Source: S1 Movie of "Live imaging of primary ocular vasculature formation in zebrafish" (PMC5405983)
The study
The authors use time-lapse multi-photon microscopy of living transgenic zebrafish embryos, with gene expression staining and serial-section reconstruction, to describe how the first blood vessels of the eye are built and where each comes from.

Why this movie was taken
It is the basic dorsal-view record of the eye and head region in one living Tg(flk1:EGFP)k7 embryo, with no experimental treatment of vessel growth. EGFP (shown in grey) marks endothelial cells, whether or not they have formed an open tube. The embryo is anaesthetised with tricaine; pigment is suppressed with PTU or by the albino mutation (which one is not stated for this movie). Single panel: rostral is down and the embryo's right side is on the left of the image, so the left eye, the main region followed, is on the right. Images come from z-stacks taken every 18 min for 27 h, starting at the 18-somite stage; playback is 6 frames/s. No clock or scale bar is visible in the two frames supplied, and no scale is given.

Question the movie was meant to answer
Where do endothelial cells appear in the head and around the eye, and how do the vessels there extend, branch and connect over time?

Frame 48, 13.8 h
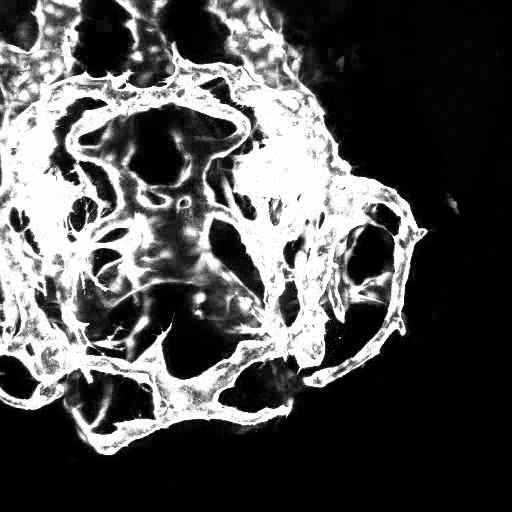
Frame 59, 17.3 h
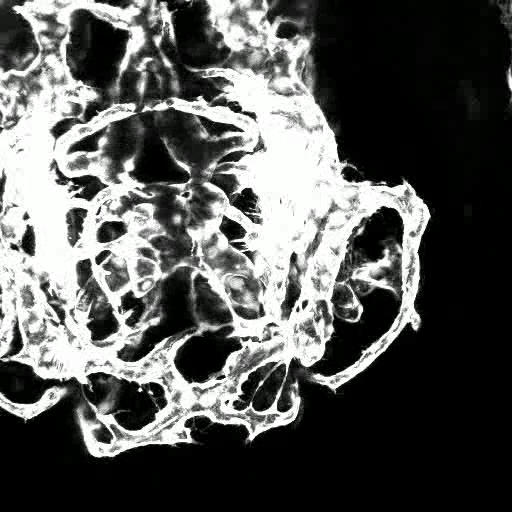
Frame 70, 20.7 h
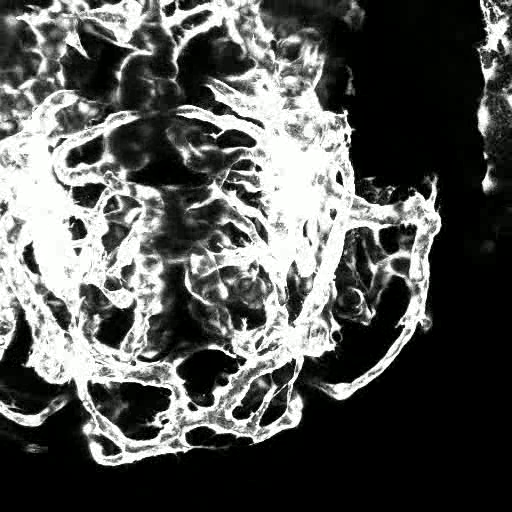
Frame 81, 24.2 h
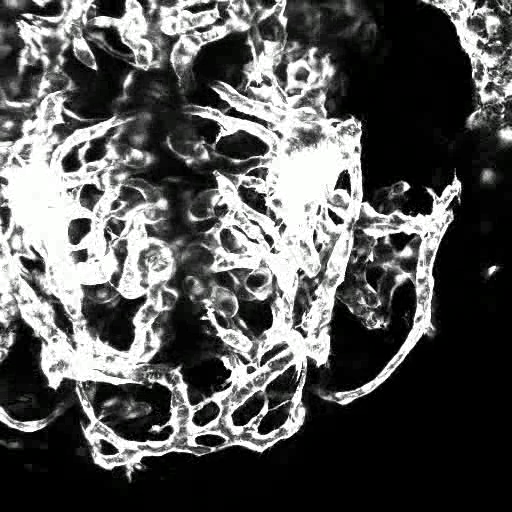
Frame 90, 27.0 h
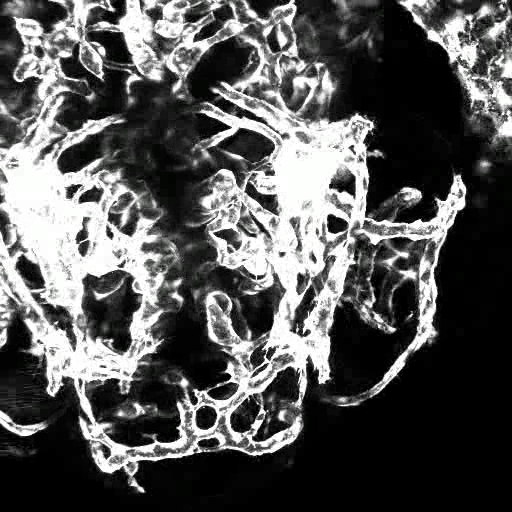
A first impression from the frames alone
Founder connections are the ones later lost, in two separate vessel beds. Seen: the embryo's right limb of the rostral bridge comes from the first cord to cross the midline (about 2.8-5 h). It is a broad cord with paired edges for many hours, then fades at its corner from about 24.5 h, leaving a stump by 27.0 h. The later outer limb along the forebrain remains. The notes report a similar order in the left eye, where the first midbrain branch is lost by about 16.6 h after a later neighbour widens. Inference: the earliest routes may act as temporary scaffolds that are dismantled once a later parallel route carries the load. The bridge case is notable because the lost segment was wide and mature-looking. Established: flow-dependent pruning of redundant zebrafish vessels is known. A founder-first bias across beds is my guess, from two cases in one embryo. The bridge loss could also be a bend moving deeper.

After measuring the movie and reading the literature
Early vessel links: one known loss, one doubtful
Of two early vessel links that seemed to be dismantled in one embryo, the eye link is pruned in a way already published, while the wide link over the brain fades in a way that may only mean it left the imaged depth, and its counterpart stays in two other recordings.

The reader saw two founder links vanish and suggested that first-made vessels are temporary scaffolds. Of the two, one loss is sound and one is doubtful, and the deciding test for the second, the original z-stack, is not available.

In the rostral bridge the birth order is right: a midline thread at about 3.5-4 h, the outer forebrain limb from frame 25 to 40. The right founder limb does disappear from the projection, its weakest point falling from about 200 to 22 grey levels between frames 77 and 90, while the outer limb and the left founder limb stay bright. In mid-limb it dims to about a third while keeping its 17-19 px breadth, as a streaked band. The anterior cerebral vein over the midbrain roof meanwhile opens a midline gap that reaches about 70 px. Both vessels lie dorsally; the bridge is missing from the ventral slices. I infer that the growing brain lifts its highest vessels out of the stack. The evidence is mixed: the corner narrows to one wall at frames 80-82, the stump thins and ends in a ring at frames 86-90, the midline gap began about 6 h earlier, and midline brightness shows no trend. Real one-sided regression stays possible, at about 25%.

Other recordings give no repeat: 0 of 2. In S5 the matching right limb is an open tube, present to the last frame at about 64 hpf. In S3 the left limb stays thick to the end. Matching limbs between views is my identification. With the left limb of this embryo, three founder limbs persist.

The eye case is real. The first sprout of the dorsal ciliary vein gains a second, more caudal root by frames 34-39, thins to a thread and is gone at frame 58, about 17 h. The lost root is the rostral one. S5 consolidates similarly, birth order unknown; S3 is too saturated. Cause and flow are untested.

The source paper draws two dorsal ciliary vein roots (Figs 3, 9), even at 2.5 dpf, so losing one is not universal; I found no description of either loss. One of two sprouts being often pruned is published (PMC4406013), as is pruning of a neighbouring older branch after a new one joins (PMC3795766) and preferential pruning of early-formed, looping midbrain segments (PMC3419171).

The founder-first rule thus rests on one sound loss, against three founder limbs kept, and adds little to what is in print.

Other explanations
A. Real regression of the right limb in this embryo (about 25%). For: a parallel outer route exists; corner narrowing at frames 80-82 and ring-ended, thinning stump at 86-90. Against: the mid-limb dims without narrowing; loss in 1-3 h against roughly 8-10 h of thinning in the eye root; left limb kept; 0 of 2 other movies lose it.
B. A bend moving deeper (about 5%). Against: dorsal corner; deep vessels in this movie stay visible as grey lines, this fades to streaks.
C. Founder age itself predicts loss (about 5%). 1 sound loss only; against it, 3 founder bridge limbs persist (S1 left, S3 left, S5 right). Not tested statistically.
D. Bleaching or display scaling: rejected, the outer and left limbs keep their brightness over the same frames.
E. Eye root hidden by projection rather than pruned (about 10%). Against: progressive thinning to a stretched thread; same event published.

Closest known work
PMC4406013 (opened, passages), nearest: 1-2 sprouts leave the PMBC to form the dorsal radial vessel (= DCV), bridge, and 'often one of the two sprouts will be pruned' (Fig 1C, Movie 2). Same event as the eye case. The passages read do not say whether the first-born sprout is the one lost; the birth order in this one embryo is all that is left as new. 
PMC3795766 (opened, passages): a perfused older vessel, the dorsal CrDI, is reproducibly pruned after the NCA joins; flow is a regulator. Same principle, neighbouring eye vessel. 
PMC3419171 (opened, passages): in larval zebrafish midbrain, early-formed, loop-forming segments are preferentially pruned and most later-formed ones are not, attributed to low, unstable flow. The same general idea, measured in many larvae; differs in stage (2-7.5 dpf) and bed. 
PMC8318303 (abstract in search only): pruning of a large-diameter vessel from the caudal vein plexus, so loss of a wide vessel is not new in kind.

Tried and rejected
Box-median limb intensity: mostly saturated at 255, uninformative; replaced by bottleneck connectivity. Fixed-threshold thickness measures single walls and falls as the limb dims; replaced by half-own-peak extent, which gave a mixed result at the corner, reported above. Midline-band brightness as a sign of dorsal loss: no clear trend (73-115), so it does not support truncation. ACeV bottleneck was already low at frame 66 (18-38), so no timing from it. Apparent S5 limb thinning at frames 24-30 (14 to 6-7 px): an artefact of measuring one wall, since direct view shows an open tube. S3 eye roots: too saturated. Which S5 root was first: two strands present at frame 1. Search on ACeV/prosencephalic vein regression: nothing relevant.

